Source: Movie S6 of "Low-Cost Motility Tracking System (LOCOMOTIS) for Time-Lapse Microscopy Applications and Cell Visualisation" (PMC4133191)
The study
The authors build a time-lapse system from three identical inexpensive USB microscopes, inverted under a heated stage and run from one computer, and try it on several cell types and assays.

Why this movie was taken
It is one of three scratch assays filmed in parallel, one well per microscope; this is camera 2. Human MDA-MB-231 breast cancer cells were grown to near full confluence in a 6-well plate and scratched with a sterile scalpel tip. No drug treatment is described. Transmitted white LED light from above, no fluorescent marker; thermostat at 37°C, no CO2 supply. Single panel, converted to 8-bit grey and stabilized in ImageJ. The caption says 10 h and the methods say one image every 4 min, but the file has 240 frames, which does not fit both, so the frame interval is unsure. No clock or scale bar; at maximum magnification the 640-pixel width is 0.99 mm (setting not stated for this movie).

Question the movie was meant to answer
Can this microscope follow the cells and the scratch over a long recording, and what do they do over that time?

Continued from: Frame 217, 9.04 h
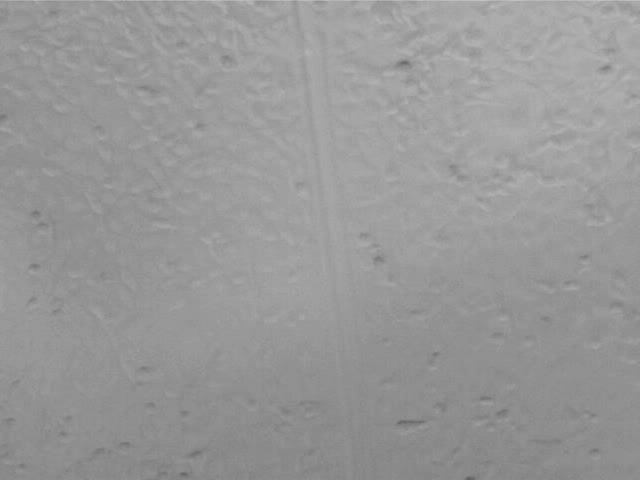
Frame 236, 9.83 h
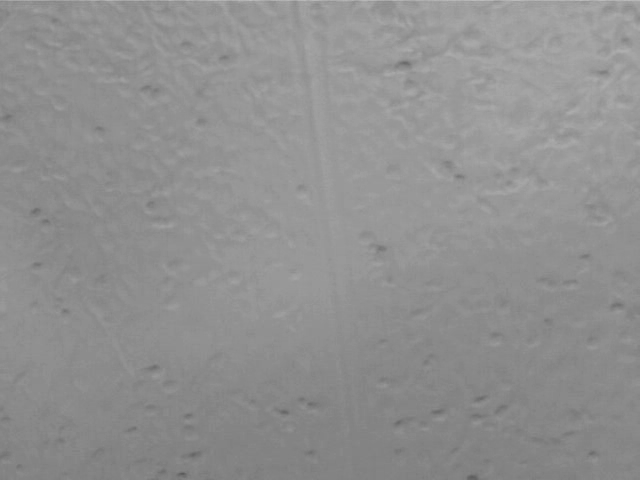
The cells keep contracting and respreading in place, and some that seemed inert are now changing shape. Low on the right margin, the dark two-lobed cell stays a long rod until about 9.3 h, then shortens and tilts, while a neighbour becomes a separate dark, elongated body. That weakens my reading of death or firm anchorage: actomyosin may be pulling in one end as its adhesions fail, although a dying cell can also shrink.

Midway down this margin, the lower compact body shifts toward the upper one, which fades, probably by flattening. The two neighbours are thus drawing together after meeting, perhaps through a contact or a shared adhesion. In the right bare patch, the wavy edge becomes shorter and more broken without advancing, so those lamellipodia have probably stalled or partly retracted. Beside it, a dark lump resolves into two bodies by about 9.5 h, possibly a division.

Low on the left margin, beaded bodies become compact and dark, through contraction or death. The long straight process nearby keeps its course, still joined to a cell body at its upper end, so it is probably a taut process or retraction fibre with little active growth. No cell clearly crosses the groove.

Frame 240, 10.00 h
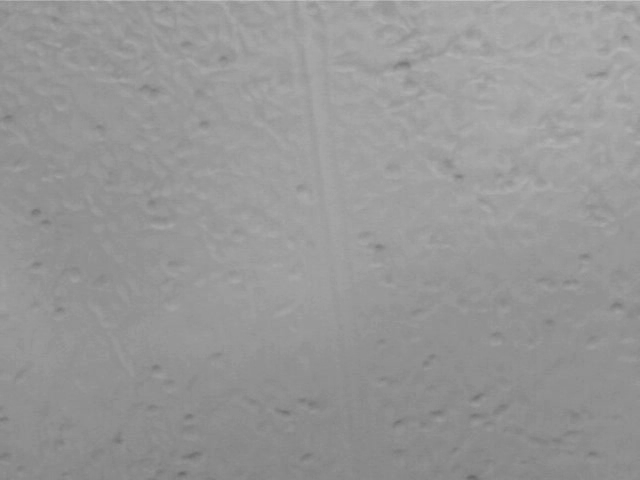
The sheet is still remodelling at the level of single cells, and the groove stays uncrossed as the recording reaches its nominal 10 h. Low in the left sheet, an elongated dark cell contracts within the first frame or two into a smaller, rounder body and stays so, probably by actomyosin pulling in its ends. Below it, a compact dark body seems to shift by about a cell length and reorient. That is fast for crawling, so it is probably loosely held and tipping or sliding, unless one cell faded as a neighbour rounded. Nearer the left margin, a faint rounded cell becomes a slim, oblique one by about 9.92 h and keeps that form, through polarisation or contraction.

On the right margin, the two compact neighbours stay close without merging or separating. In the upper half, cells still border both sides of the groove, and none clearly crosses it. Continued shape change shows many cells remain active; failure to bridge the cut could reflect the groove, scalpel injury or missing CO2, which this movie alone cannot separate.

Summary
MDA-MB-231 cells freed on one side by the cut polarise and advance individually, probably by Rac-driven lamellipodia and integrin adhesions. At 0 h both margins bordered empty plastic beside the scalpel groove, with rounded cells along the cut. In the upper half, protrusions had taken up about half of the free margin by 1.5–2 h, and flat cells lay against both sides of the groove by about 4.4 h: very roughly 25–35 µm of advance on the right and 15–20 µm on the left at maximal magnification. On the lower left a strip 30–40 µm wide still looked clear at about 6 h. No body clearly crossed the groove.

Throughout, cells rounded, elongated and respread. The clearest divisions, seen as a ball that elongates and splits, came near 2.8 and 3.1 h; others probably came near 0.8, 4.1 and 5.7 h. Some cells blebbed or darkened, possibly dying. Relief fell steadily from the start, in the groove as well as in the cells, so focus drift probably hid flat cells. I therefore cannot say how far the lower gap filled, nor whether late dark, compact cells reflect death, rounding or optics.

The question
The movie answers this partly. The microscope holds the same field for the whole recording, and early frames resolve margins and single cells well enough to follow protrusion, gap entry and division. By the end, the groove keeps only about a fifth of its starting contrast, so late closure and survival cannot be measured. The sister wells help: camera 3 (Movie S7) loses relief in the same way, but camera 1 (Movie S5) keeps it for 10 h and shows spread, attached cells at the end. The fading thus belongs to individual microscopes rather than to the culture. The uncertain interval and scale limit speeds, and no well had supplied CO2, so its absence is untested.

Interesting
1. Cells come up to the groove and stop. In the sister wells, too, cells that reach the groove do not clearly cross it during 10 h, although uncut insert gaps are entered by individual MDA-MB-231 cells (PMC3935829). The cut plastic may block adhesion or steer cells by contact guidance. Confidence is moderate to good. Compare scalpel wounds with barrier-insert gaps on uncut plastic, using labelled nuclei.

2. Many rounded cells at the upper right cut give way to flat, gap-facing cells by 2.47 h. Injured or loosened edge cells may recover and respread, so early closure may partly be spreading rather than migration. Confidence is moderate, because some could have detached or been replaced. Track labelled nuclei and membranes, with a dye for membrane damage at wounding.

3. Rounded cells are not always inert. One on the left margin creeps steadily, halving its distance to the groove between about 4.5 and 9.8 h, and another moves about 40 µm along the right margin in under an hour near 8 h. They may crawl while poorly spread or slide while loosely held. Confidence in the movement is good, in its cause low. Refocus during the run, add adhesion and viability markers, and compare bicarbonate- with HEPES-buffered medium.

